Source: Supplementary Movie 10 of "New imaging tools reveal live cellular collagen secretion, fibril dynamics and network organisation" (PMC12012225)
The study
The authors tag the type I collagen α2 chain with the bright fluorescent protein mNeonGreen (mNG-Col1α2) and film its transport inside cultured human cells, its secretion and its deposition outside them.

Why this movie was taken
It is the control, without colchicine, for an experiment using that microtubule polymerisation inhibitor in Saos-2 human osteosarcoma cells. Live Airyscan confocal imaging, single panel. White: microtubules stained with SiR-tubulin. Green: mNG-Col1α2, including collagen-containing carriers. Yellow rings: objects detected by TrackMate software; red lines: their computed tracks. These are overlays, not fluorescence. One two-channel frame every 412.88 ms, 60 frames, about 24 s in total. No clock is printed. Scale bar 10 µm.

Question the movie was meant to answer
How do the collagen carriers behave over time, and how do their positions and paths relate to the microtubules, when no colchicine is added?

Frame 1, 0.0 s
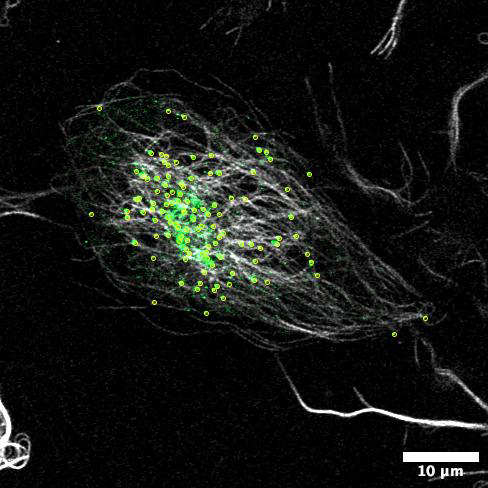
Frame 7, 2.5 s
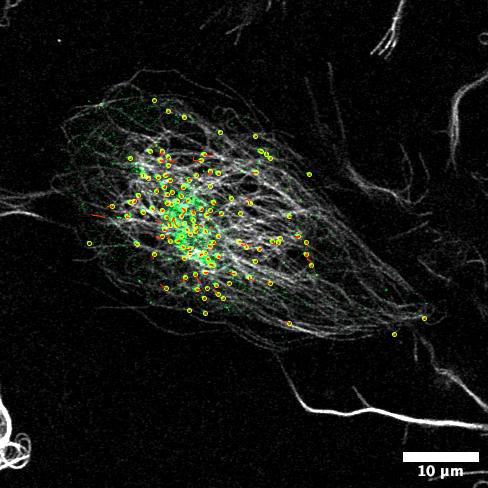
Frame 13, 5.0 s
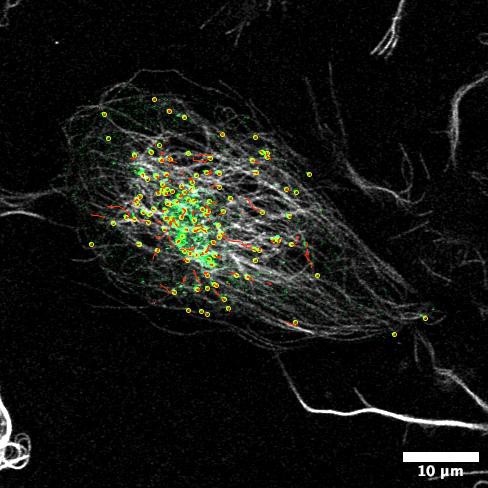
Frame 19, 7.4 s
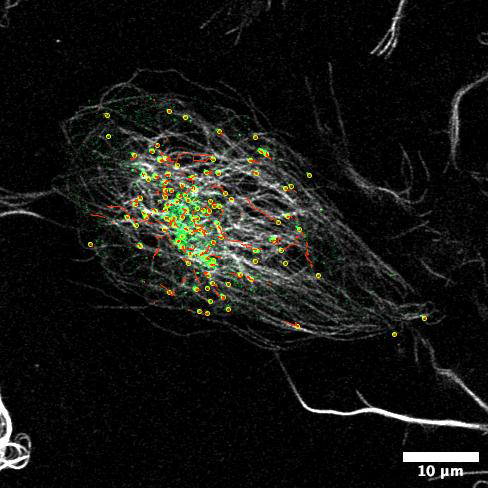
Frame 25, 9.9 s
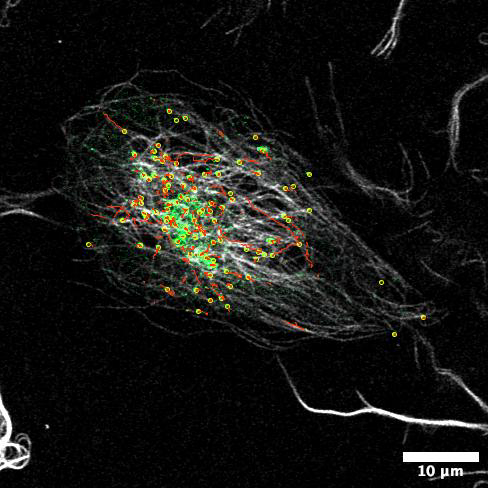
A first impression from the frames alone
Collagen puncta converge, form an elongated body, split, make an excursion and come back. Seen: three separate detections in a diagonal row at 0 s draw together by about 5-7 s. They become one brighter mNG-Col1α2 body, which looks stretched by about 10.7-11.6 s. From 12.4 s this resolves into a row of puncta; one moves roughly 2 µm away by about 15.7 s, then slips back to within about 1 µm of its stationary neighbour by 23.5 s. The notes describe the departure and return, but not the convergence and elongation before it. Established: motor pulling can draw membrane tubules that then divide or recoil. Inference: this may be a collagen-filled membrane undergoing reversible fusion or tubulation, for example an ER exit site extending a carrier that fails to detach, with an elastic neck drawing it back. Independent puncta passing within the resolution limit remain possible.

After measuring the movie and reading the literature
Collagen carriers meet, separate, and one returns
In one cell, three bright collagen spots crowd together for a few seconds, three spots reappear, and one runs about 2.5 micrometres away beside a microtubule and comes most of the way back; separate carriers sharing a track explain this most simply, but brief fusion could not be tested.

What cannot be tested comes first: whether these carriers fused, or stayed joined by a neck. Green is clipped and partly hidden by tracking rings, there is no depth information, and no marker identifies the compartment. Everything below is one event in one cell.

Seen: near the upper margin of this Saos-2 cell, three collagen puncta about 1 µm apart draw together. Three are last resolved at 5.0 s; the right-hand two usually read as one from about 4 s, and all three share one ring by 9.1 s. The resulting body is 1.2-1.3 µm long. Its profile has one lobe at 10.3-10.7 s and two, 0.9 µm apart, at 11.1-11.6 s. At 13.2 s there are three puncta again. Three in and three out fits separate carriers, but fusion followed by fission would give the same count.

One punctum then moves to about 2.7 µm from its neighbour by 16 s at 0.4-0.9 µm/s, drifts back, waits near 1.7 µm for about 2.5 s and ends 0.66 µm away. The return is real; re-merging is not seen. A second detection on the same path late on leaves slight doubt about identity.

Inferred: a microtubule-driven run that reverses. A tubulin line already ran parallel to the route, about 0.26 µm to one side, and the speed overlaps the authors' mean of 0.79 µm/s. A released elastic neck should recoil fastest at first; this return paused, then sped up. No motor was imaged.

Against me: green above grey along the axis rose from 2-4 to 40-50 after departure, as a bridge would, though track and ring overlays also raise it. Overlay-free HT1080 footage contains rod-like collagen objects, so stretched carriers exist. The same footage shows two isolated pairs that join and part, without a chance-encounter control.

Reversing tracks were 4 of 24 far movers here, this event included, 2 of 47 in the HT1080 movie (7 of 112 with a looser threshold), and 0 of 5 with colchicine, too few to count as absence.

The paper reports microtubule movement, its loss with colchicine, and one carrier that passes a secretion site and returns, but I found no account of this event. Motor-driven bidirectional carriers are known (PMC4021352). I call it a modest new example of a known behaviour: about 70% separate carriers, 15% reversible fusion, 10% recoiling tubule, 5% artefact.

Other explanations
1) Reversible fusion or kiss-and-run: about 15%. For: one ring and one body for about 2.5 s, single-lobed at frames 26-27. Against: two lobes by frame 28 and three objects at frame 33. Intensity conservation untestable.
2) Tethered tubule or ER exit site with elastic recoil: about 10%. For: departure and return; on-axis green-minus-grey 40-50 after departure; rod-like objects in MOESM5. Against: paused, late-accelerating return. The bridge test is inconclusive: on-axis G 48 against flanks 27, but the same line had G 60-66 before departure from a microtubule, and overlay enters afterwards. No exit-site marker.
3) Tracker, clipping or compression artefact as the whole cause: about 5%. Against: unringed green itself moves apart in frames 27-35. For: the single body is partly made by rings, clipping and compression blocks.
Pure projection at different depths is included in the best explanation; a single plane cannot separate it from docking.

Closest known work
Nearest: PMC4021352 (Brown 2014; opened, keyword passages, mainly abstract): microtubule motors drive bidirectional motility and morphology of ER-to-Golgi carriers; dynein depletion causes tubulation. Same: reversing secretory carriers. Differs: cargo and compartment (unknown here). What is left as new is only this one collagen I example with crowding before the run.
PMC10511052 (procollagen IV, HT-1080; opened, passages): 300-500 nm carriers that may fuse with each other after budding; cites tubules for procollagen I. Differs: collagen IV, no reversible event in passages read.
PMC8103548 (GFP-COL1A1 RUSH; opened, passages): peripheral puncta and tubular post-Golgi carriers. Differs: no out-and-back event in passages read.
PMC11930776 (procollagen X; opened, one passage): no match seen.
PMC7704110, PMC4709264, PMC7710357: search abstracts only, not opened.

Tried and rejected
Summed green excess as a fusion test: rejected, clipping and growing overlay. Bridge profile: inconclusive, with pre-existing microtubule and later overlay. Loose merge/split count in MOESM5 (14 and 22): rejected, three of four inspected sites were dim noise. Strict count 5 and 7; several lie beside the dense pool, so only two isolated pairs seen by eye are used. No time-shuffled null was run, so encounters above chance are unknown. Ring tracking failed in MOESM8 (7 tracks). Ring detection itself was not validated against manual counts. Nearly all allowed calls were used, so these were not repeated.

